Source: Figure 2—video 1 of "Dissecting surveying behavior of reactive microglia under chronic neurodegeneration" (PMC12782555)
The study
The authors make acute slices of cerebral cortex from adult mice, either non-infected or infected with prions, and use time-lapse imaging to follow how microglia and related myeloid cells behave around neurons.

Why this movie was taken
It is an initial recording from a non-infected control. The mouse is Cx3cr1/EGFP, in which EGFP replaces part of the Cx3cr1 gene and marks myeloid cells, including microglia (green). Hoechst stains nuclei (blue); the caption calls them neuronal nuclei, although the dye itself is not specific to neurons. Single panel, both channels merged. The slice is kept at 37°C and 5% CO2 and imaged with a 10X objective as z-stacks of 10 planes, 2 µm apart; how the planes were combined for the movie is not stated. One image every 5 min for 6 h; the file has more frames than this implies, so images are probably repeated. No clock is printed. Scale bar 20 µm.

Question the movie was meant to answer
In a slice from a non-infected brain, what do the shape, cell body position and processes of the green cells do over hours of imaging, and how does the fluorescence signal hold up?

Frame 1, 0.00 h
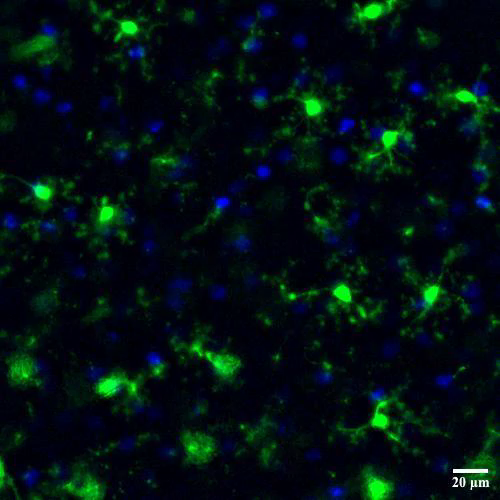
Microglia, the resident macrophages of the brain, tile this slice of adult cortex, each holding its own patch of tissue among neurons and other glia. They express the fractalkine receptor CX3CR1, and here its gene drives EGFP, which fills the cytoplasm and outlines the soma and larger branches. Hoechst marks nuclei of any cell type, so a microglial soma beside a nucleus is not proof of contact with a neuron. In the intact healthy cortex, somata stay largely in place while fine processes extend and retract within minutes, sampling synapses and neuronal cell bodies and turning toward ATP released by injury. The movie asks whether cells in a non-infected slice keep that stationary, branched habit over hours, giving a baseline for prion-infected brain. Cutting is itself an injury, so some reaction is possible.

At the start, most sharply resolved cells look ramified and homeostatic: compact somata about 10 µm across, spaced tens of micrometres apart, with thin branches breaking into punctate arbors, probably fine processes only partly captured by the shallow stack. Several broader, hazier cells have few resolvable branches; they may lie out of focus or have begun to round up after slicing. Motility cannot be judged from one frame.

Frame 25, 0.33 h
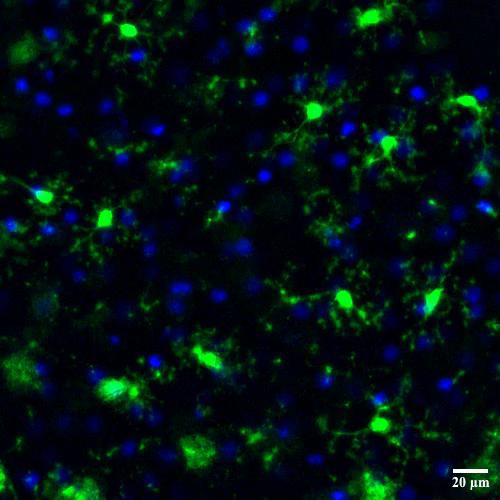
Over these 20 minutes most microglia stay put and rework their arbors, consistent with surveillance from a fixed soma. Sharp somata keep their places beside the same nuclei; cells and nuclei shift together by about 2 µm, so this is slice drift, not migration. Near the top centre, one cell now shows a long thin process running down and away from its soma. Its neighbour to the right loses the fan of short branches below its soma and shows a looser, more spread arbor. Such changes within minutes fit actin-driven extension and retraction, as known from intact cortex. However, many nuclei also sharpen, so the focal depth has probably shifted and some branches may simply have entered or left the shallow stack.

One hazy cell in the lower centre is an exception. Its broad body condenses into a compact, elongated one whose brightest point lies about 9 µm up along its former branch, although neighbouring nuclei hold still once drift is removed. Sharpening alone should not carry a body sideways, so cytoplasm or the soma itself probably moved into the branch; a tilted cell cut at a new depth is the alternative. EGFP remains strong, with no obvious early fading.

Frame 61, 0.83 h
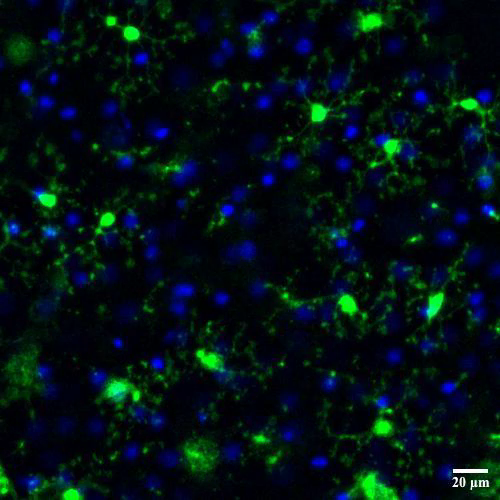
The microglia keep surveying from fixed somata, and this half hour shows gains and losses in different arbors rather than a shared reaction to slicing. Sharp somata stay beside the same nuclei, apart from about 2 µm of common drift. The top-centre cell now has several fine processes radiating up and to the right, while its long lower process looks thinner. Its lower-right neighbour forms a curved, loop-like arbor that persists over the last 10 minutes or so. Toward the left edge, one cell loses its long outward process and its soma looks rounder.

Such redistribution probably reflects local actin assembly and disassembly, though no target or ATP source can be identified. Focus still limits the reading: a hazy cell at the lower left edge resolves into a compact soma while another nearby dims, so slow depth drift probably contributes, and the lost process may simply have left the stack. Soma EGFP remains strong, without general fading.

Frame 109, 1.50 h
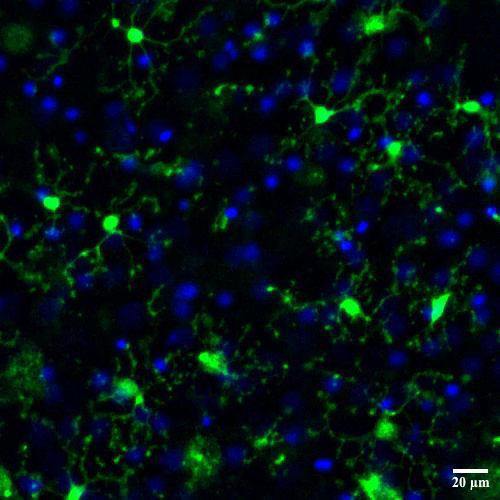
The microglia keep their somata anchored while presenting much more continuous, branched arbors, showing that the cells remain ramified about 1.5 h into imaging. Somata hold their places beside the same nuclei, apart from about 2 µm of shared drift. Long branches become traceable on the upper-left cell and on both left-hand cells, so the earlier loss of a process and rounder soma near the left edge were probably effects of focus rather than retraction.

Much of this gain appears across the field between about 1.16 and 1.27 h, just as two lower somata blur, which favours a depth shift over synchronized outgrowth. Local remodelling probably continues alongside it: one left-hand cell's lower branch lengthens and subdivides in steps, with a transient bead that could be cytoplasm moving along it. The top-centre soma tapers into a thicker rightward process, while its neighbour's loop breaks up. Sharp somata retain strong EGFP, so bleaching is not evident.

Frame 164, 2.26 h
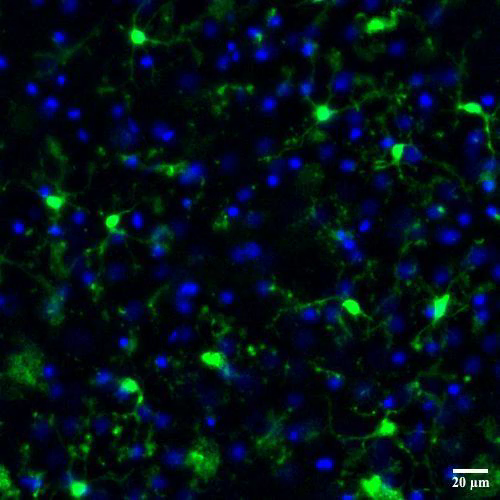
The microglia keep surveying from anchored somata, and their branches turn over on a scale of minutes. The rounder of the two left-hand cells shows this best: its middle lower branch lengthens to roughly 35–40 µm by about 2.0 h, persists at 2.13 h, then is no longer traceable at that length by 2.26 h, while its thin right-hand branch fades. This suits probing by local actin assembly and withdrawal, though a branch tilting out of the shallow stack would look similar.

Soma outlines also change: the top-centre cell's rightward taper rounds up and a process now runs down and left, while its lower-right neighbour becomes narrower with a downward branch.

Below the left-hand cells, processes converge on a nucleus. The rounder cell's outer lower branch reaches its edge by about 1.7 h, and a hazy band from the left edge of the field runs to the same place by about 1.9 h. EGFP around that nucleus roughly triples between 1.66 and 2.00 h and persists. Arriving processes probably explain it, although the faint haze there at the start of the movie shows that depth alone can bring signal in. Lower somata sharpen while upper-left fine arbors fade, so continued focal drift, rather than widespread retraction, probably explains much of the loss. Soma EGFP stays strong.

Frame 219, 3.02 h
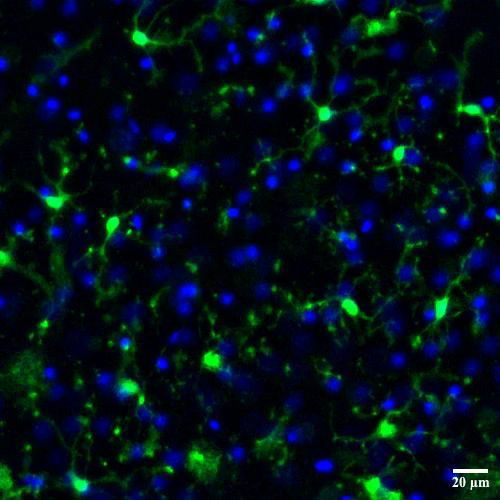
The microglia remain ramified three hours in, and one soma appears to move. The hazy band from the left edge becomes a thick, clearly continuous arm after a depth shift at about 2.4 h, and bright swellings appear near its tip from 2.63 h, perhaps cytoplasm collecting there. At about 2.91 h a bright, soma-like body enters the field at the arm's base, and by 3.02 h its leading edge lies about 4 µm inside. Neighbouring nuclei shift less than 0.5 µm and no general refocusing occurs then, so the soma has probably advanced along its own process, though cytoplasm flowing into the arm's base would look similar. A separate broad, hazy strand above the nucleus is not part of this arm; it may be an out-of-focus process or cell.

The rounder left-hand cell regains a forked lower arbor, then its right fork thins. Much of the regained branching coincides with blurring of lower somata between 2.38 and 2.51 h, so refocusing contributes. Other sharp somata hold their places and keep strong EGFP.

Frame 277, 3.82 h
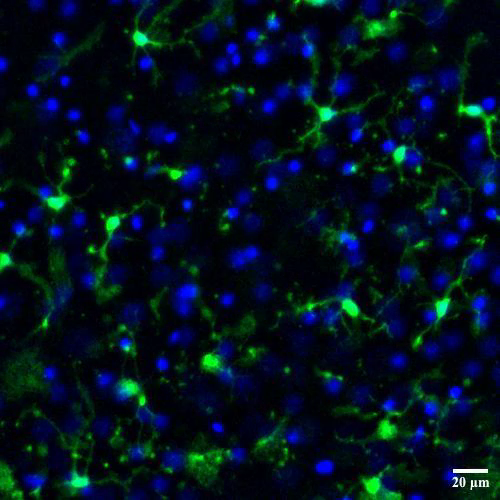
The microglia remain ramified at nearly four hours, now presenting fewer, more continuous processes and starting to remodel more slowly. Until about 3.5 h roughly a quarter of the fine-process area changes at each 5-min step; afterwards it is about a fifth. In other acute slices microglial dynamics decline from 3–4 h after cutting [PMC13365027], so this could be the start of a slice response.

The left-edge cell's body advances about 1 µm more by 3.16 h, then holds; the swellings near its arm's tip give way to a narrow taper, which briefly trails a thin extension around 3.28 h. This fits cytoplasm redistributing as the tip probes. Below it, a cell sends a long process upward, continuous from about 3.1 h; its course kinks, then straightens by 3.69 h, suggesting genuine remodelling. The rounder left-hand cell's lower branch curves around a nucleus, clearest at 3.42–3.69 h, then looks more compact. It could be sampling that cell, but overlap in depth is equally possible.

The top-centre cell's arbor resolves into stout radiating branches. Several somata now show Hoechst overlap, probably their own nuclei, while some lower somata blur, so depth drift contributes. Sharp somata retain strong EGFP, without clear bleaching.

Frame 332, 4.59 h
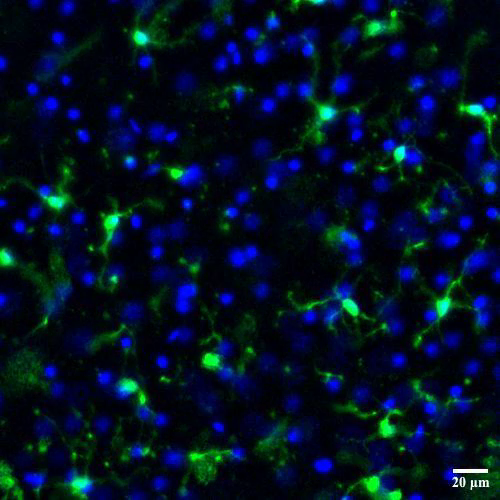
The microglia stay anchored while individual process tips keep working locally. The rounder left-hand cell curls the end of its lower branch into a hook beside a nucleus by 3.95 h. Its tip thins and brightens at 4.07 h, then condenses into a compact spot within the curl from about 4.34 h. This repeated bending in one place strengthens the case for sampling; a cup closing around debris is also possible, but no uptake is visible. Below it, a broad process beside another nucleus develops from a faint patch at 4.07 h into an arm about 20 µm long by 4.59 h, probably extension, helped by focus.

The bottom-left cell's long upward process fades, and fine arbors blur in the upper left while branches sharpen in the lower right, so depth drift probably outweighs retraction. A hazy, soma-like body replaces fine speckling right of centre, perhaps for the same reason. The left-edge body now shows Hoechst overlap, supporting a soma. Soma EGFP remains strong.

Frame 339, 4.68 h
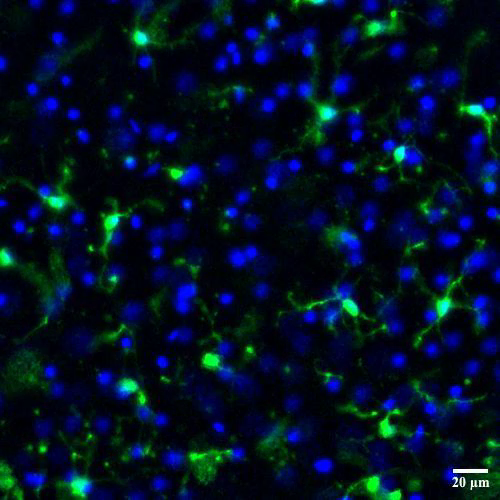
The microglia stay anchored and their tips change only locally, as expected for about one 5-min sampling step. Somata keep their places beside the same nuclei. The rounder left-hand cell still holds its hook and compact spot, so this contact, or apparent contact, outlasts the step without visible uptake.

In the lower centre, the cell with the compact soma shows less of the curled branching just above it, while a straighter segment becomes traceable farther out. To its right, an elongated patch condenses into a bright spot, and a process tip above forms a rounded swelling. These probably reflect cytoplasm shifting along thin processes and actin-driven bending, though small depth changes could mimic them. The broad arm I read as extending is now fainter at its blunt end, so its growth has not clearly continued. Soma EGFP remains strong.

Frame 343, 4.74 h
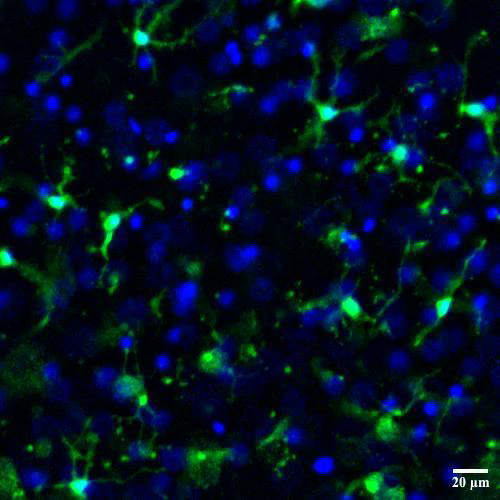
The microglia keep their somata anchored and their arbors ramified, and most of this step's change is a depth shift rather than remodelling. Within about 5 min, upper-left and upper-right cells show long continuous branches, while several lower somata and many nuclei blur together; synchronized outgrowth this fast and this widespread is unlikely.

The new depth helps with anatomy. To the right of the compact-soma cell, the lower-centre-right cell appears to send a process past a nucleus to a blunt segment, roughly 45 µm away, that had looked isolated, so some scattered pieces are probably parts of intact arbors rather than fragments. Its opposite branch blurs at the same time. The bottom-left cell again shows thin, forked upward branches, supporting defocus over retraction when they faded.

The broad arm I read as probable extension almost vanishes with this shift, so focus may explain much of its earlier appearance. The rounder left-hand cell's hook and spot also soften, leaving contact or uptake unresolved. Sharp somata remain strongly EGFP-positive.

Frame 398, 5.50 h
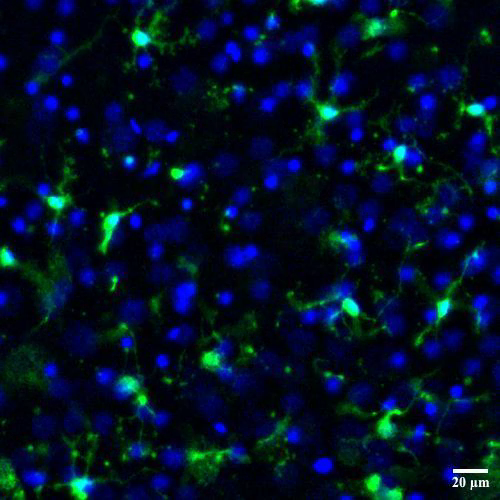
The microglia stay ramified and anchored, and the clearest local change is the rounder left-hand cell withdrawing its lower branch. Its curled tip condenses into a round, bright spot by 4.99–5.13 h as the link to the branch fades to a beaded thread, then lengthens into a short rod from 5.25 h. Above it, the branch end forks by 5.13 h and becomes a single blunt stump by 5.50 h, about 20 µm from the soma centre; the hook had reached about 40 µm. The branch also thickens beside the soma, so cytoplasm is probably being drawn back while a remnant is left some 13 µm beyond the stump. The link may be too thin or too deep to see, so shedding of a fragment is unproven, and no uptake is visible. The swelling on its right-hand branch also shrinks.

Remodelling across the field keeps slowing: about 15% of fine-process area changes per 5-min step, half the rate of the first three hours, while nuclear outlines fluctuate no less than before. Depth drift still matters: the upper-left cell's long branches give way to short, speckled ones and an upper-right process fades, while lower-right branches and many nuclei sharpen. Sharp somata keep strong EGFP.

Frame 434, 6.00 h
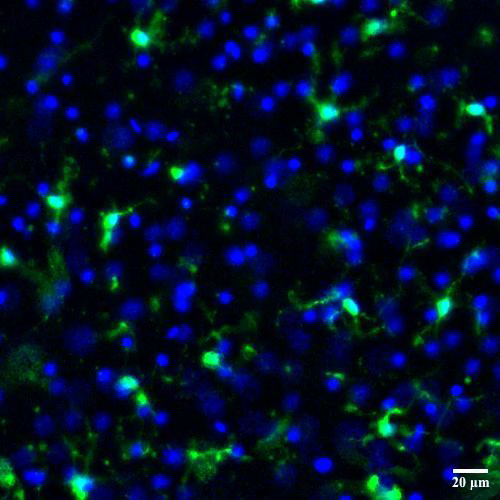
The microglia finish six hours still branched, with somata beside the same nuclei and no collective shift to an amoeboid shape, but with sparser, slower arbors. The rounder left-hand cell keeps only a thick stump, which draws in slightly further, and the detached-looking rod below persists for the whole half hour, beading into two spots and then softening. It neither clearly rejoins the branch nor disappears, so a remnant linked by an unseen thread and a shed fragment both remain possible.

In the lower centre, a hazy cell resolves into a compact soma with a Y-shaped process above it from about 5.6 h. To its left, long thin processes rising from another soma fade by about 5.8 h. These opposite changes favour slow depth drift.

By now the traceable length of fine branches is little more than half of that near 1.5 h, and only about 14% of their area changes per 5-min step. Many somata and nuclei are sharp and overall EGFP is nearly unchanged, so focus and bleaching probably do not explain all of the loss. Genuine simplification is likely to contribute: in other acute slices, microglia have fewer branches and slower processes at 4–8 h than earlier [PMC11604457]. Photodamage could act in the same direction.

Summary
Microglia sample cortex by keeping their somata in place while actin-driven processes extend, bend and withdraw; CX3CR1-driven EGFP outlines these cells. Over six hours the sharp somata stay within about 4 µm of their places among neighbouring nuclei. Cells and nuclei drift together by several micrometres, mostly before 1.5 h. Arbors start punctate, are most extensive at about 1.3–1.8 and 2.4–2.9 h, each following a focus step, then thin out; by 6.00 h traceable fine branches have little more than half their 1.5 h length. Remodelling also slows: nearly 30% of fine-process area changes per 5-min step until about 3 h, and about 14% by the end, while nuclear outlines show no such fall over the same hours. The rounder left-hand cell shows the clearest local change: its lower branch hooks beside a nucleus near 3.95 h, then withdraws to a stump by 5.50 h, leaving a detached-looking rod. Two somata may move: one hazy lower-centre body shifts about 10 µm along its branch in the first 0.4 h, and one at the left edge advances about 5 µm into the field between 2.83 and 3.16 h. Both then stop. No long-distance migration or collective amoeboid change occurs.

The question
Mostly answered. Somata are largely stationary, apart from the two short shifts above. Their outlines change modestly: some taper, narrow or elongate. Processes remodel over minutes and cells stay branched, but from about 3–3.5 h arbors become simpler and slower. In other acute slices, dynamics decline from 3–4 h after cutting [PMC13365027] and process coverage halves within 5 h [PMC11208608], so the first three hours are probably the better baseline. Depth drift in a shallow stack still limits measures of single branches. EGFP holds up: its field mean changes little, although saturated somata could hide modest bleaching. A prion-infected sub-clinical slice from the same study keeps a high process turnover throughout its recording, but one slice each is not a comparison.

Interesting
1. Hoechst rises steadily from the start, about sixfold in nuclei away from microglia, and microglial somata gain it too. It also rises in the infected slice, so it is not special to this control. Slow dye penetration probably explains most of it; membrane damage cannot be excluded. Test: longer preloading, efflux blockers and a dead-cell dye.

2. Process turnover halves after about 3 h while nuclear outlines stay as steady as before. A response to slicing is likely, as microglia in slices react to injury-related ATP and move toward the cut surface [PMC11208608]; light damage is an alternative, and such movement in depth could itself look like defocus. Moderate confidence. Test: deeper stacks, reduced illumination, delayed imaging starts and P2Y12 block.

3. The rounder left-hand cell's tip hooks beside a nucleus, then a rod remains from 5.25 to 6.00 h, about 13 µm beyond the shortened branch. It could be a remnant on an unseen thread or a shed fragment. Persistence is fairly certain, detachment is not. Test: high-resolution imaging with membrane and debris labels, followed by electron microscopy.

